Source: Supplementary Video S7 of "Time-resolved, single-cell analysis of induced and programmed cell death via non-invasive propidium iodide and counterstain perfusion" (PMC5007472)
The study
The authors grow bacteria and yeast as monolayers in a microfluidic device, perfuse them continuously with low-dose propidium iodide (PI) and a counterstain, and follow the state of single cells by time-lapse microscopy.

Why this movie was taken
It belongs to the yeast part. Commercial baker's yeast (Saccharomyces cerevisiae) was pre-cultured under famine conditions (48 h in YPD or 0.9% NaCl; which one applies here is not stated), then perfused with fresh YPD. PO-PRO-1 (blue) is a small DNA-binding dye used to indicate cells that have lost membrane potential or have membrane injury. PI (red), used alongside it in these experiments, marks cells with a compromised membrane; it has no separate panel here. Left panel: merge of phase contrast and fluorescence. Right panel: PO-PRO-1 alone. The printed clock runs from 6.8 to 13.8 hours. Methods give 30 min between yeast images, but the frame count suggests a shorter interval, so this is uncertain. 100x objective; scale bar 5 µm.

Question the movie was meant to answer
How does the PO-PRO-1 signal in individual yeast cells behave over time, where is it located, and what do those cells do meanwhile?

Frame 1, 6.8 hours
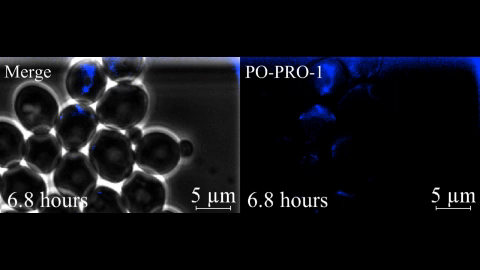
These are budding yeast, packed as a monolayer under a steady flow of fresh YPD after 48 hours of famine. Each cell has a rigid wall around a plasma membrane that the proton pump Pma1 keeps electrically polarised. Given sugar and nitrogen, a healthy cell re-enters the cycle and grows a daughter from one site on its cortex. PO-PRO-1 is a cationic DNA-binding dye that should stay largely out of an intact cell, so its entry is read as depolarisation or membrane injury, and PI entry as a more severe breach. The experiment asks whether dye uptake commits a cell to death, or whether it can be partial and reversible.

At 6.8 hours the population is at least partly growing: the outermost cell carries a small bud, and another small bud sits at its junction with a neighbour. Most cells are phase-dark and intact, with little PO-PRO-1. One cell holds a broad internal patch, though glow along the chamber edge may add to it, and the cell below has a cap confined to the pole facing it. Others show only thin peripheral arcs. No compact nuclear staining is visible, so the dye is probably held at the cortex or in membrane compartments rather than flooding in to reach DNA. No PI signal appears either, but PI has no panel here and may not be in the merge, so its absence is weak evidence of an intact membrane.

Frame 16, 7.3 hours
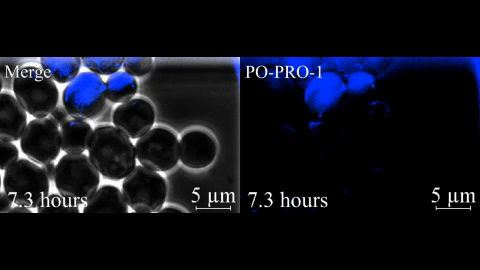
The colony is proliferating while PO-PRO-1 loading rises sharply in only a few cells. The outermost mother has enlarged her bud from about 2 µm to 5 µm across, against her own 6 µm, probably by polarised secretion of new membrane and wall. That adds roughly 60 µm³ in half an hour, or 2 µm³ per minute. This is about the top of the range weighed for single budding yeast (up to 2 pg per minute, PMC9217925), and plausible for large, well-fed baker's yeast. Small buds also sit in junctions deeper in the layer, and growth has pushed neighbours into new positions.

A large cell is now broadly filled with dye and touches a smaller, likewise stained cell, probably its daughter. The large one may be the earlier patch-bearing cell, but the gap and rearrangement leave its identity uncertain. Depolarisation or a mild leak would admit dye this way, and because the glow over the open medium has not changed, the rise belongs to the cells. Both keep smooth, phase-dark outlines, arguing against lysis. The cell beneath, probably the earlier capped one, keeps only a small patch at the pole facing the bright cell, so dye is not simply spreading through the layer.

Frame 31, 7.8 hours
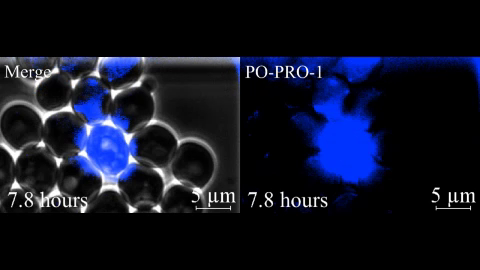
One cell has abruptly lost its barrier to PO-PRO-1 while its neighbours keep growing. The large oval, granular cell beside the outermost mother was nearly dye-free at 7.3 hours and is now filled to display saturation, so its entry happened within one clock step. It has kept its oval outline but lost its phase-dark look, with granules showing through. Together these suggest a leaking membrane and diluted cytoplasm, more than simple depolarisation. The wall still holds its shape, and no PI is evident. Saturation hides whether the dye is on DNA or throughout the cytoplasm.

The neighbours are stained only on the sides facing this cell and stay phase-dark, so most of that signal is probably its glow; the polar caps I described earlier may partly have been glow too. The cell directly above carries a more extensive signal and may hold dye itself. The layer has shifted, so the earlier bright pair cannot be traced confidently. A small new bud at the colony edge shows that division continues nearby.

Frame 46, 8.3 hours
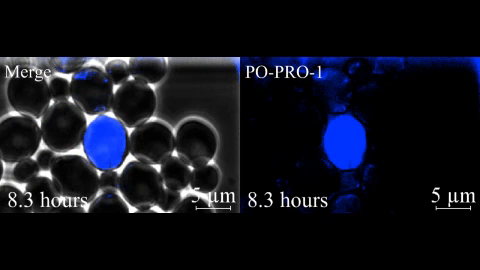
The stained cell still holds PO-PRO-1, but beneath the dye its body has turned phase-dark again, so it has probably begun to repair itself while the cells around it bud. At 7.8 hours its interior was paler than the medium; now it is darker, whereas its neighbours kept the same darkness, so a focus change is an unlikely cause. A resealed membrane and a re-concentrated cytoplasm would look like this. It has neither shrunk nor burst.

Its dye now ends sharply at its outline, which suggests the dye is trapped inside, probably bound to nucleic acids and membranes. The signal is still saturated, so it cannot show whether dye is concentrated at the nucleus. The surrounding halo has collapsed although the glow over the open medium has hardly changed, so the cell probably emits less in total, having exported or diluted dye, and a change of exposure is unlikely.

Most neighbours lost their facing-side signal along with the halo, confirming it was mostly glow. The cell above is different: it keeps a dim, bounded signal with brighter patches, so it probably holds some dye itself.

Small cells or buds now sit beside the outermost cells and in several junctions. One about 3 µm across, faintly stained, is wedged between the stained cell's lower pole and another faintly stained cell. It could be the bud of either; if it is the stained cell's, that cell is still alive.

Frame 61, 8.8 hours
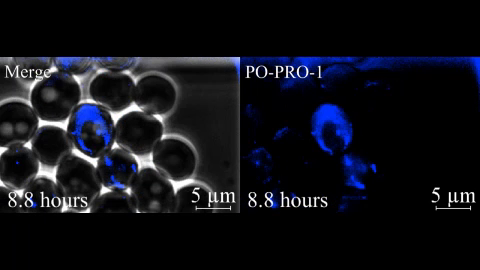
The stained cell has apparently lost much of its PO-PRO-1 within one clock step while staying phase-dark, so its barrier failure looks reversible. This assumes the oval cell in roughly the same place is the same one; the layer has rearranged, so that is likely but not certain. Its total signal has fallen by about half or more, while the glow over the open medium is steady. Dye now forms a thick cap at one pole with arms around a rounded, dye-poor interior, probably cytoplasm and membranes surrounding the vacuole. This is not a compact nuclear pattern. The pattern alone does not show survival: in the same study's film of a dying cell, PO-PRO-1 also spares a large round body, but there the stain lasts for hours and PI follows. A resealed, repolarised membrane could let this cell export or dilute its dye.

The cell touching its lower pole carries irregular patches. It sits where the small, faintly stained cell was at 8.3 hours and is probably that cell, grown from about 3 to 5.5 µm and richer in dye. It could be a daughter that inherited dye from the stained cell, but the cell on its other side is an equally possible mother, and it could have taken up dye itself. Pale round bodies, probably vacuoles, now show in unstained neighbours too, though focus may contribute.

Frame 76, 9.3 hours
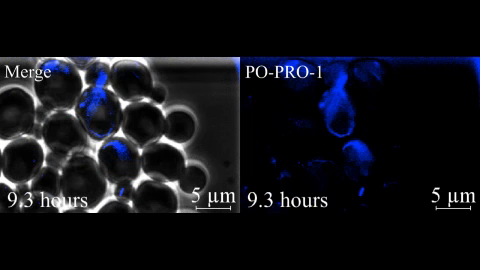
The stained cell now appears to be budding, the strongest sign so far that it survived its PO-PRO-1 uptake. Its dye tapers from the upper pole through a narrow junction into a small cell above, like mother and bud sharing cytoplasm or membranes through an open neck. In budding yeast, myosin V motors carry organelles along actin cables into the bud; dye-laden membranes could be inherited this way, though a dividing nucleus could also contribute to the streak. A separate, overlapping neighbour is not excluded.

The mother is phase-dark and shows less saturated dye, with only a thin rim around the dye-poor, probably vacuolar interior. Sharing with a bud, growth and export could all lower the signal.

The cell below has exchanged scattered patches for a cap toward the stained cell. This is probably its own dye, since the nearby rim is dim. A small cell at its opposite end, possibly its bud, holds a compact streak. Unstained edge cells also carry buds, so growth continues in both groups.

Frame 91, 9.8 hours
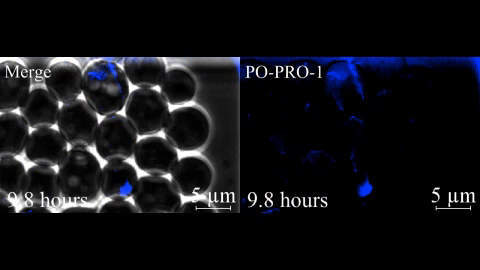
The cell below the stained cell has apparently handed much of its PO-PRO-1 to its bud within one clock step while staying phase-dark. This assumes the layer moved as a block toward the chamber edge, as the preserved neighbour order suggests. The mother's signal has dropped about tenfold, although the glow over the open medium is no dimmer. The small cell at her far end, probably her bud, has grown from under 3 to about 5 µm and gained roughly two fifths of what she lost, now packed in a bright mass about 2 µm across. A faint thread crosses their contact and leads toward that mass. Partition at division therefore explains part of her clearance, and export or dilution could account for the rest.

The mass is about as wide as a yeast nucleus (radius near 1 µm, PMC5201014), and a late-anaphase nucleus leaves a thin tube between its two halves. But a dividing nucleus should leave an equally stained half in the mother, who has almost none, so dye-laden membranes are the better guess. Export by the mother with separate uptake by the daughter could look the same.

The original stained cell keeps dye at its upper pole and along one flank, around pale bodies that are probably vacuole lobes. Its presumed bud has left the view, so that division remains unconfirmed. Edge buds have also become large cells, showing that growth continues.

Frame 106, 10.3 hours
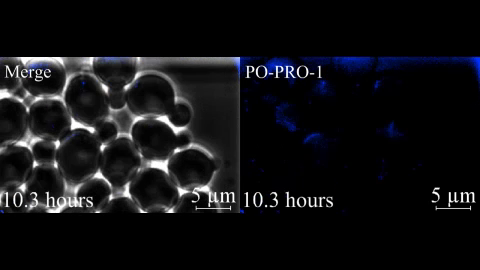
The colony has entered a burst of budding, and no cell in view now carries strong PO-PRO-1. Edge cells that were large and smooth at 9.8 hours give way to cells bearing small buds: two outer cells have clear buds pointing into open medium, a third has a tiny outgrowth that is probably a new bud, and a fourth has one pointing into the layer. So many buds at once suggests partly aligned cell cycles, perhaps left over from re-entry after famine, though replacement by other cells could also contribute.

The stained oval cell and the compact dye mass are both gone. The layer has rearranged too much to tell whether those cells exported or diluted their dye or were pushed out of view, so this is not evidence of recovery; it also shows how fragile my earlier cell tracking was. The faint remaining patches and arcs lie in phase-dark cells, one of them apparently budding, so weak signal need not mean death. No clear PI appears.

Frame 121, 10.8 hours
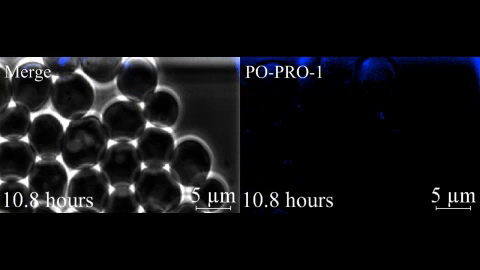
The colony has moved from budding to enlarging its daughters, and the layer has become almost free of PO-PRO-1. Few small buds remain; most cells are now rounded and of similar size. The outermost mother and her bud probably persist as the pair near the chamber edge, with the daughter now nearly her mother's size. This fits the partly aligned cell cycles suggested at 10.3 hours, although displacement leaves the other pairings uncertain.

The faint patches and arcs inside the layer have almost all gone while the cells stay phase-dark. Growth and export probably lowered the dye, but cell replacement or a focus change could do the same. A large interior cell shows two pale, dye-free bodies, probably vacuole lobes.

The exception is the presumed mother, whose end nearest the chamber edge now carries a diffuse, bounded PO-PRO-1 signal. She may be taking up dye, though edge glow contributes. She remains phase-dark without clear PI, so this is not evidence of death.

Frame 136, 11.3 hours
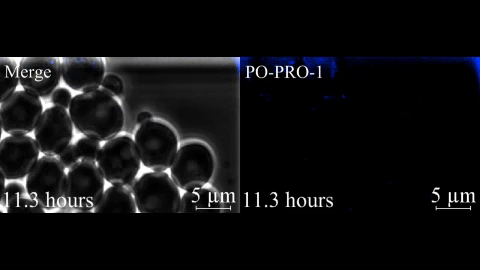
The colony has started another round of budding, while PO-PRO-1 stays almost absent from the layer. One outer cell has a new bud about 2 µm across pointing into open medium. A slightly larger bud sits where the large oval cell meets its neighbour at the chamber edge, so its mother is unclear. Another small bud caps an elongated cell, and more small cells fill a deeper junction. Budding at 10.3 hours, enlargement at 10.8 and budding again now could fit partly aligned cycles. But one hour is short for a full yeast cycle, since bud growth to division alone took 57 minutes or more in single cells weighed elsewhere (PMC9217925). The buds now are therefore more probably on cells that were not budding at 10.3 hours, or on cells newly moved into view.

The presumed mother's bounded dye signal is gone, but rearrangement prevents tracing her, so clearance cannot be claimed. Cells at the chamber edge show only diffuse signal mixed with edge glow, and a faint streak marks the contact above the oval cell. All remain phase-dark, several with pale, probably vacuolar bodies, and without clear PI.

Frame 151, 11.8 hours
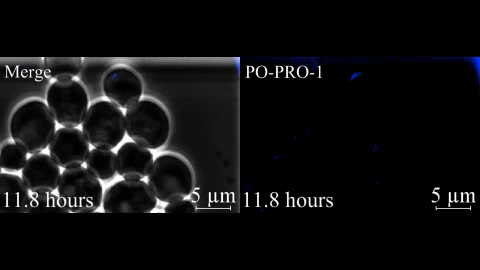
The colony has changed its membership or arrangement, and PO-PRO-1 loading is now confined to a small structure inside one living-looking cell. That outermost cell, about 5 µm across, holds a curved streak roughly 1.5 µm long, set in from its wall. The edge glow has mostly collapsed, so this is probably real uptake or retained dye. A mitochondrial tubule or other membrane compartment is a reasonable guess; polarised mitochondria attract cationic dyes in other work, but part of a nucleus is also possible. The cell stays round and phase-dark without clear PI, arguing against a general breach of its membrane.

The large oval cell and the small outward-pointing buds at 11.3 hours are no longer recognisable. Open medium now borders cells where the layer had been packed, so growth pressure or flow has probably displaced or removed cells. The rounded cells here may include enlarged daughters, but lineages cannot be followed, which weakens my inference of aligned cycles. Only faint dye traces remain deeper in the layer.

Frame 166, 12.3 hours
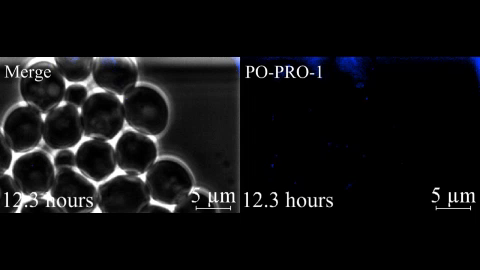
The colony is growing to refill the space opened at 11.8 hours, and its neighbour order now looks preserved well enough to follow a few cells tentatively. A small cell below the large central one has apparently enlarged from about 4 to nearly 6 µm, probably a daughter building the size she needs to commit to her own cycle. Two cells or buds about 3 µm across now occupy junctions, though their mothers are unclear.

The streak-bearing cell is probably the one still resting across the same two neighbours, now larger and pushed toward the chamber edge. Its compact PO-PRO-1 streak has given way to a diffuse patch at the edge-facing end and a small spot near the opposite pole. Dye may have redistributed among its membranes or been replaced by new uptake, but edge glow contributes, as in the dimmer cell alongside. Both stay phase-dark without clear PI, so the signal reports no lethal breach. A vacuolated neighbour is almost unstained, and the deeper layer holds only specks.

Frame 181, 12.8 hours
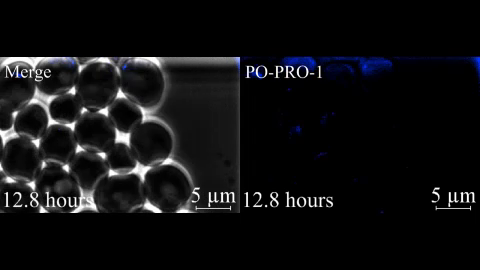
The colony is now building daughters toward mature size, and PO-PRO-1 appears as small deposits in more cells without stopping growth. At 12.3 hours two cells or buds about 3 µm across sat in junctions. Several cells of about 4 to 5 µm now lie among the larger ones, probably young daughters whose secretion of new membrane and wall is expanding the surface. Cells also occupy the pocket of medium that was open beside the vacuolated cell, as expected of continued refilling. Neighbour order has changed too much to pair mothers with daughters, so displacement may have contributed.

Deeper in the layer, three small PO-PRO-1 clusters lie near the margins of phase-dark cells, and could be dye in cortical membranes or organelles. Cells at the chamber edge carry broader patches or arcs; the outermost also has a brighter spot near its contact with a neighbour. These patches have strengthened while the glow over the open medium stayed weak, so much of their signal probably comes from dye in these cells or in others just beyond the edge. The streak-bearing cell can no longer be identified, so its dye's fate is unknown. Smooth, phase-dark outlines argue against lethal breaches.

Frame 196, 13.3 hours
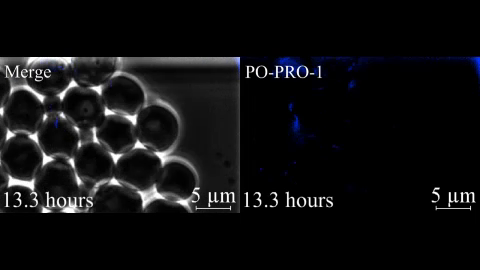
The colony has begun new growth at a bud while its young cells approach mature size, and one cell that is probably budding carries PO-PRO-1 on its budding side. Most of the 4 to 5 µm cells of 12.8 hours have given way to fuller ones, and a bud about 2.3 µm across sits in a junction. This bud touches a phase-dark cell whose adjoining pole holds a bright streak, about 2 µm long, trailing into its interior, and a smaller dye spot lies in the bud itself. This would fit delivery of dye-laden membranes, or part of a nucleus, through the neck, as suggested at 9.3 hours. The bud might instead belong to the cell above, and no transfer was seen.

The streak could have developed from a cluster at 12.8 hours, but rearrangement prevents tracing it. Most of the broad patches near the chamber edge have faded, though one remains. The glow over the open medium did not fade with them, so their loss more probably reflects cells being replaced, or dye leaving them. Elsewhere only specks remain in phase-dark cells, so local dye still coexists with growth.

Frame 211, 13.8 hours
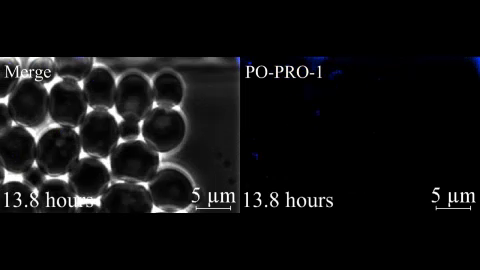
The colony ends the movie still growing, with almost no PO-PRO-1 left in the layer. The glow over the open medium is also at its weakest, so dimmer illumination or less dye may account for part of that. An outermost cell about 6 µm across now touches a smaller one of about 4.5 µm, probably her enlarging daughter. Beside them, an elongated cell narrows toward what may be its bud, 2.5 to 3 µm across, and another small bud fills a deeper junction. If the outer cell is the one that was unbudded at 13.3 hours, her daughter added nearly 50 µm³ in half an hour. That rate is no faster than the outermost bud's between 6.8 and 7.3 hours, but starting with no bud makes it demanding, so flow and growth pressure may instead have brought in other cells.

The streak-bearing cell and its dye-spotted bud can no longer be identified, so neither clearance nor inheritance can be claimed. A large cell with pale, probably vacuolar bodies holds only a faint speck at its margin. Localised dye has coexisted with growth throughout, but the best case for reversible loading remains the tentatively tracked cells between 7.8 and 9.8 hours.

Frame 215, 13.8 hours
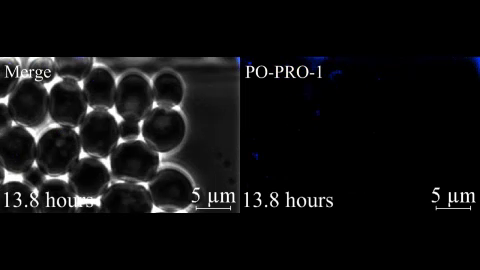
The colony did not visibly change: every cell, bud and PO-PRO-1 deposit keeps its place and the clock still reads 13.8 hours, so this is almost certainly the same time point held on screen. The unchanged bud sizes and dye specks therefore say nothing about whether growth has stopped or dye is being stably retained.

As the endpoint, the layer consists of phase-dark, smooth-walled cells, several with buds or small daughters beside them, and only a few faint PO-PRO-1 deposits near cell margins. Without clear PI or broadly stained cells, most membranes here are probably intact and polarised. That describes the survivors in view; because cells were displaced throughout, it cannot show that every cell that once took up dye recovered.

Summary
Budding yeast revived from famine by fresh YPD keep their plasma membranes polarised and grow daughters, while PO-PRO-1 reports cells whose barrier or potential has weakened. At 6.8 hours the colony was already budding, with patchy dye in a few cells. By 7.8 hours one large oval cell had filled to display saturation within one half-hour step and turned paler than the medium, yet did not burst. By 8.3 hours it was phase-dark again under its dye; at 8.8 hours much of the dye had gone, leaving it around a dye-poor, probably vacuolar interior, and at 9.3 hours the cell was possibly budding. A neighbour lost about nine tenths of its dye by 9.8 hours, as a compact mass holding roughly two fifths of the loss appeared in its presumed bud. From 10.3 hours strong staining was gone from view, while buds appeared and small cells enlarged. Weak, local deposits came and went until 13.8 hours, when the layer was phase-dark, budding and almost unstained. Growth pressure or flow displaced cells throughout, so most lineages were lost.

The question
The movie answers partly. PO-PRO-1 signal was transient and varied between cells: whole-cell filling at 7.8–8.3 hours, then caps, rims and patches around dye-poor interiors at 8.8–9.8 hours, and mostly specks later. It was never a clear nuclear pattern, although saturation hides the nucleus at the peak and the mass at 9.8 hours is nucleus-sized. Stained cells kept their outlines and sat among growing neighbours; some probably budded (9.3, 9.8, 13.3 hours). This supports reversible loading without inevitable death, and contrasts with the same study's film of a dying cell, where the stain lasts for hours and PI follows. It rests on tentative tracking. No PI was seen, but PI may not be displayed here. The near-empty panel at 13.8 hours cannot prove recovery, because stained cells may have left the view and the background glow had dimmed too.

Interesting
First, dye may pass from mother to bud: streaks or threads crossed presumed necks at 9.3 and 9.8 hours, the daughter gained as the mother lost at 9.8, and a bud held a spot at 13.3. Daughters might inherit dye-laden membranes, or a nucleus might be dividing, though the nearly empty mother at 9.8 hours speaks against an equal nuclear split. Confidence is moderate for partition, low for the carrier; test with bud-neck, mitochondrial and nuclear markers, faster imaging and a myo2 mutant.

Second, dye spared round interiors, clearest at 8.8 hours. The vacuole may exclude dye while cytoplasm and membranes hold it. A dying cell in the same study shows a similar pattern, so it does not by itself mark survival. Confidence is moderate for exclusion, low for the dye's exact site; test with a Vph1-GFP vacuole marker and confocal sections.

Third, the 7.8-hour cell seemed to lose its barrier abruptly, regain its dark body within half an hour and shed much of its dye within an hour. Membrane resealing, repolarisation or dye export could explain this. Confidence is moderate at best, because images are half an hour apart and identity rests on position and neighbours; test by trapping single cells with a potential reporter and PI, and by deleting the exporter Pdr5.

